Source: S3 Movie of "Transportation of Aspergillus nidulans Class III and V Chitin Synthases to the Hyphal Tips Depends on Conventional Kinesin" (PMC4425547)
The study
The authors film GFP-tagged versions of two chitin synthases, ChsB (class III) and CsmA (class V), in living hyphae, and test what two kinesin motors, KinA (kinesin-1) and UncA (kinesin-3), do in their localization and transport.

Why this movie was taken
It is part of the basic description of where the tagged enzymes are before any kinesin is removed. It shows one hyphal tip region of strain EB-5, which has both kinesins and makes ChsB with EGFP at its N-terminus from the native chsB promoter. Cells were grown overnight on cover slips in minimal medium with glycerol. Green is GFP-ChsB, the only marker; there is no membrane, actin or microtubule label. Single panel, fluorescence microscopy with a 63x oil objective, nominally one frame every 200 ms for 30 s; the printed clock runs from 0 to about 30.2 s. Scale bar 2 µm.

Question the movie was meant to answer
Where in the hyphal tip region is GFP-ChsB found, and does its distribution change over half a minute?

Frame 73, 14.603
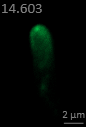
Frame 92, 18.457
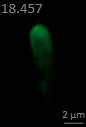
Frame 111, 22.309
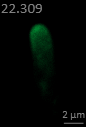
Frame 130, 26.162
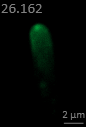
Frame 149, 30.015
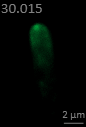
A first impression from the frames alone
The apical ChsB store loosens into the dome for several seconds, then condenses again at nearly the same place. Seen: the cluster is compact at 16.2 s and merges into a broad cap by 17.2-18.5 s. It returns partly and obliquely elongated near 19.7 s, is broad again from 20.7 to 24.1 s, then becomes a compact spot by 24.9-25.8 s. The cap stays relatively bright throughout, and no thin apical rim appears. Bleaching alone cannot restore the cluster's contrast, and the cell outline shows no large focus change. Inference: vesicles may disperse and regroup around a persistent but flexible site, for example an actin or polarisome scaffold. A cluster tilting out of focus remains the main alternative. Other work reports pulsing of tip chitin synthase in Botrytis, but one cycle in 30 s cannot establish a rhythm.

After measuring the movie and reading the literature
Enzyme cluster at fungal tip loosens, then reforms
In one filmed fungal tip, the bright cluster of a wall-building enzyme fades partly into its surroundings for about seven seconds and sharpens again at almost the same place; this fits vesicle behaviour already described in this species, though a tilt of the cluster out of focus cannot be excluded.

ChsB, a chitin synthase, reaches the hyphal tip in vesicles that gather in the Spitzenkörper. The first reader saw this cluster loosen and tighten again in a wild-type tip. What would settle why, namely z-stacks, an actin or polarisome marker and more hyphae, does not exist for this movie. The cause is therefore untested.

The event itself is there, once, in one hypha. The ratio of the spot to a nearby ring is 1.99 at frames 81-83, 1.59 at 85-95, 1.48 at 113-120, 1.85 at 125-130 and 1.97 at the end, against frame noise of 0.05. The spot brightens again even in raw values while the cell bleaches. It returns within about 0.1 µm, in a hypha that itself drifts sideways by as much. The loosening is modest: the central 0.4 µm loses about a tenth of its share of tip signal. It is also not one clean step, since contrast had been sinking since about frame 40.

Whole-cell defocus is unlikely: blurring the compact frames to match the dip would widen the apical and left edges to 3.5-4.3 pixels, but they stay at 1.7-2.6. Local tilt remains open. The right edge does blur during the deepest part, and brightness moves from the right flank to the left and stays there. Part of that flank measurement reflects sideways drift. Signal within 0.9 µm is steady during the loss, which both readings predict, and dips during the return, which neither explains well.

No other movie gives a clear repeat (0 of 5). A CsmA spot only sharpens slowly; the second wild-type ChsB movie shows a fall and rise in contrast, but its tip is saturated early and broad later; the kinesin mutants lack a comparable spot. Spot strength does not follow tip speed.

The source paper says that ChsB is mainly at the Spitzenkörper; Fig 1C is a single still, and Figs 2 and 3 do not show this change. The behaviour is nevertheless in print. A Botrytis study of the same enzyme class reports repeated accumulation and dispersion, with a z-stack control, and quotes 30±7 s for A. nidulans; I could not open the quoted work. Another A. nidulans study finds 10-20% fluctuations in tip vesicle signal.

I put vesicle dispersal and regrouping at about 55% and depth tilt at about 40%. Either way this is a small instance of a known kind of behaviour or a focus effect, not a new finding.

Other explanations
(1) Cluster tilting or wandering in depth. For: Methods list an Axiophot with arc lamp and no confocal; flanks change sides; the right edge widens from 2.5 to 4.0 px at frames 113-120, close to what a blur matching that contrast predicts (4.5 px); total near the site is conserved. Against: apex and left edges do not widen; Botrytis z-stacks attribute similar fluctuations to accumulation. About 40%, not excluded. (2) Whole-cell focus drift: blur needed to reproduce the contrast (sigma 2-2.5 px) would give apex and left widths of 3.5-4.3 px; observed 2.3-2.6 and 1.7-1.8. The edge widths also vary with where the signal lies (left edge 2.5 px at frames 36-46), so this is a good but not perfect gauge. About 3%. (3) Bleaching, noise or floor subtraction: against the raw rise and pedestal test. About 2%. (4) Conversion to a thin membrane crescent: no rim seen, unlike S2; unlikely.

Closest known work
Nearest opened: PMC12704382, class III chitin synthase-eGFP in Botrytis. Same: enzyme class; apical spot accumulates and disperses repeatedly (about 46 s), with z-stack control. Different: species, confocal, 4.455-s frames, 10-min recordings. It cites Takeshita 2017 for accumulation and dispersion in A. nidulans (30±7 s) and N. crassa (17±6 s). PMC5465874 (Takeshita 2017): tried, not available, so known only through that quotation. PMC9882835 (passages): A. nidulans RAB11 vesicle signal fluctuates 10-20% in steady growth with no systematic cross-correlation with speed; agrees with the small size here. PMC5880334 (passages): ChsB at Spitzenkörper and dome, and its recycling. PMC10163080 (passages): ChsB passes from Spitzenkörper to membrane. PMC4860496 (passages): tip actin cables come and go over seconds. PMC10522335 (abstract only). What is left as new: only the 0.2-s view of one partial event in this strain.

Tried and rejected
Gaussian fits of the spot hit their upper width bound in most frames and were not used. Tip speed against spot strength: r = 0.07. Rhythm: not testable in 30 s. First S4 analysis failed on array shape; rerun in a check. The tip-contrast measure used for S4 also varies in ΔkinA (1.2-1.5) and ΔuncA (1.5-2.1), so by itself it does not identify Spitzenkörper loosening. The rear bright body stays visible (peak/median 4-8) but shifts forward about 3 px late in the movie, so it is a poor focus reference.

